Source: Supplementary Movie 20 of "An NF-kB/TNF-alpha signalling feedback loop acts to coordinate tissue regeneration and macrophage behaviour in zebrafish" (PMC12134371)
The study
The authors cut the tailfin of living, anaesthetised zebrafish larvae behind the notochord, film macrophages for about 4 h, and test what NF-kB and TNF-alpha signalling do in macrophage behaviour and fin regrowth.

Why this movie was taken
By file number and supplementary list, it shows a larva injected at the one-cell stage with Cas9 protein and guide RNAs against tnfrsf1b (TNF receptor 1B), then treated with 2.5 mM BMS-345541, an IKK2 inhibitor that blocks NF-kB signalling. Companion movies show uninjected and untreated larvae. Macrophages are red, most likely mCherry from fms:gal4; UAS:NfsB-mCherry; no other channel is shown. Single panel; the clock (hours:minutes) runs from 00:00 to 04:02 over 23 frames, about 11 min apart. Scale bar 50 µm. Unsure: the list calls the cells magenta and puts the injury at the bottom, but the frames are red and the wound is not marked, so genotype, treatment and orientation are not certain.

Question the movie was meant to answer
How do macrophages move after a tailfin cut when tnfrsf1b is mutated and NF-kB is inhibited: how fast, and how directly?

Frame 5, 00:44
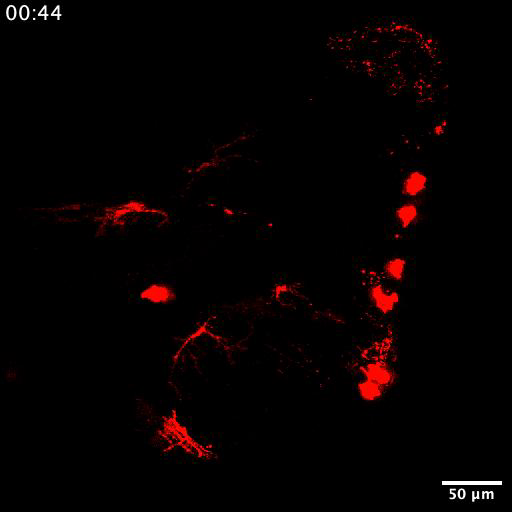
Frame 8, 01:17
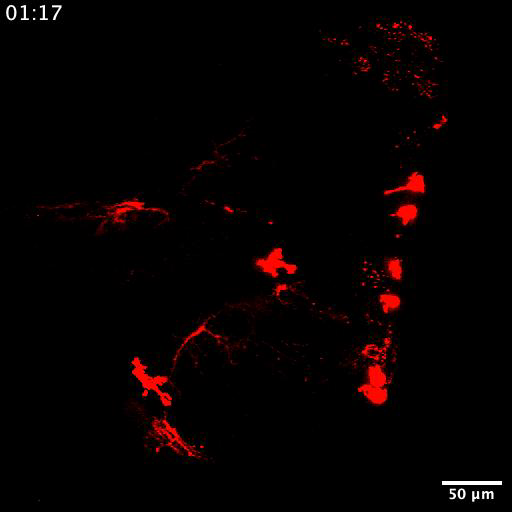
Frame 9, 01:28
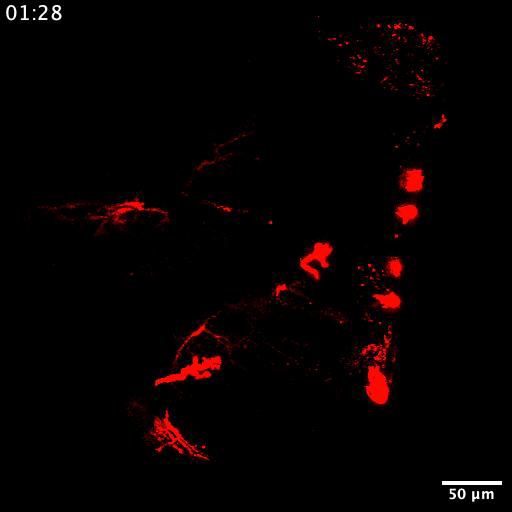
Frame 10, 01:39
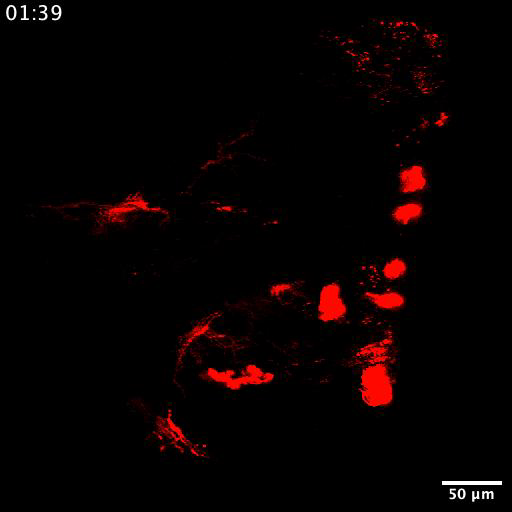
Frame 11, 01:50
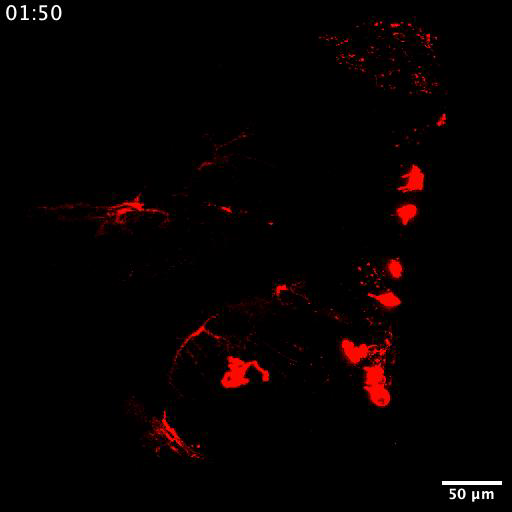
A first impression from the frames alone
All three later recruits enter through one narrow lane, and two follow almost the same track to the same branched cell. Frames: the recruits first seen at about 00:44-00:55, 02:23-02:34 and 03:18 all appear within roughly 15-20 µm of each other across a field more than 400 µm wide. The second recruit (00:55-01:28) and the fourth entrant (03:18-04:02) then follow nearly superimposable tracks to the foot of the curved branched cell. Both reorient sharply there, the second by swinging its long axis and the fourth by looping. Established: in larvae, macrophages recruited to tail wounds can come from the caudal haematopoietic tissue and move through interstitial tissue. Inference: a fixed exit point or low-resistance corridor may set the route, with the branched cell or nearby matrix acting as a landmark or obstacle. Net speed and directness would then partly reflect anatomy, which matters when comparing genotypes. Three cells could still coincide by chance.

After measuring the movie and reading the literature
Three late macrophages enter fin close together
In one cut zebrafish tail, all three macrophages that arrived late came into view within about 17 µm of each other and only two then took neighbouring paths, which chance or ordinary streams of cells beside the trunk could explain, although a real narrow route is not excluded.

After a tailfin cut, macrophages arrive from beyond the imaged tail. The first reader saw the later recruits of this larva enter through one narrow lane, with two then following almost the same track to a branched cell. What would settle the cause, vessel or fibre labels and a wider field, is missing here, so the mechanism is untested.

The entry cluster is real: 3 of 3 later entrants appear at rows 375, 373 and about 356 px, within 17 µm, at 00:44, 02:23 and 03:18. Drift of about 3 µm cannot make it. A macrophage already at that edge at the start widens 4 of 4 to 49 µm.

The tracks are similar in only 2 of 3 cells, and are neighbouring: 11 µm apart on average, 23 µm at most. The third cell turns away; its directness is 0.62 against 0.95 and 0.94, so a shared entrance did not fix how straight these cells went.

At the branched cell the evidence is mixed. The first visitor crosses its foot at 35-39 µm per frame, then pauses for one interval (3.3 µm) with its centroid 11-13 µm from the cell's outline. The second visitor turns upright against it in the last frame, so a loop cannot be followed. The structure is static and may be a pigment cell, because csf1ra reporters also label xanthophores; that is inferred.

Chance depends on how much tissue cells can enter through, which I could not measure. Three random entries this close have p = 0.005 over the whole field; the best three of four reach 12-34% in a band of 150-80 µm.

Other larvae do not agree on one answer. S17, S18 and S19 show no single gate, though the detector is fragile and one S17 group was tight at a loose threshold. In S6, cells come repeatedly down two lanes beside the trunk, which supports anatomical channelling.

The paper's Fig. 7 plots bundled, converging tracks; the passages I found do not discuss route. The nearest known result is that macrophages reach the larval tail wound along vessels and lymphatics (PMC7604347). All that is left as new is a tight group of three entrants in one larva.

I favour an ordinary trunk-side stream sampled by few cells (about 55%), over a persistent narrow corridor (about 30%) and the branched cell as landmark (about 10%). Many larvae registered on notochord and cut plane, with vessel and fibre labels, would decide. As it stands, this is a modest caution about sampling.

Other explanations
1) A persistent narrow corridor or exit point in this larva, about 30%. For: 3 of 3 entries within 17 µm over about 2.5 h, 2 of 3 on neighbouring tracks, repeated lanes in S6. Against: n=3, 4 of 4 span 49 µm, recruit 3 diverges, not found in S17-S19. Narrow corridor and ordinary stream differ only in width, which three cells cannot fix.
2) Branched cell as landmark or obstacle, about 10%. For: 2 of 3 recruits reach it, both change shape there, recruit 2 pauses one interval within 11-13 µm; in S6 cells also pass along a static branched cell. Against: recruit 2 crosses the foot at unchanged speed and pauses only beyond it; recruit 4 is seen on arrival only; recruit 3 never goes there; tracks are widest apart near it. The structure stays in place all movie and may be a xanthophore, since csf1ra reporters label these (PMC10997200); identity inferred.
3) Following a trail or other causes, about 5%; untestable, entrants are 99 and 55 min apart.
4) Drift or repeated frames: disfavoured; drift about 3 µm and shapes differ.

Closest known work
PMC7604347 (opened), nearest: after larval tail transection, macrophages and neutrophils use the cardinal vein, parachordal lymphatics, dorsal aorta and DLAV as routes. Same: recruitment along anatomical routes. Differs: counted in the trunk with vessel labels; here three single tracks in the fin without labels. Left as new: only that three entrants in one larva fell within 17 µm. PMC6413720 (opened): peripheral and CHT macrophages reach the cut at 73.5 and 41.3 µm/h; no lane in the passages read. PMC10997200 (opened): csf1ra reporter in xanthophores; bears only on the branched cell. PMC7917198 and PMC8484481: abstract openings only; macrophage migration in tlr2/myd88 mutants, and collagen guiding fin endothelium.

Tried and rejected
Superimposable tracks: rejected. Drift or duplicate frames: not supported. Shared entry fixing directness: came out against, 0.95, 0.94, 0.62. My own earlier claim that recruit 2 never stalls: wrong, withdrawn. Automated entry counts as a control: weak; positive control found recruits 2-4 in a check, but the stricter version lost recruit 4 at one threshold and split it into two at the other. In S6, five or more low-threshold hits include static or drifting structures, so no S6 count is used as a rate. S6 bar is 84 px but I did not verify its label, so S6 spacing is given in pixels. Searches 24, 25, 30, 32 showed no paper on a macrophage entry lane in the fin fold.

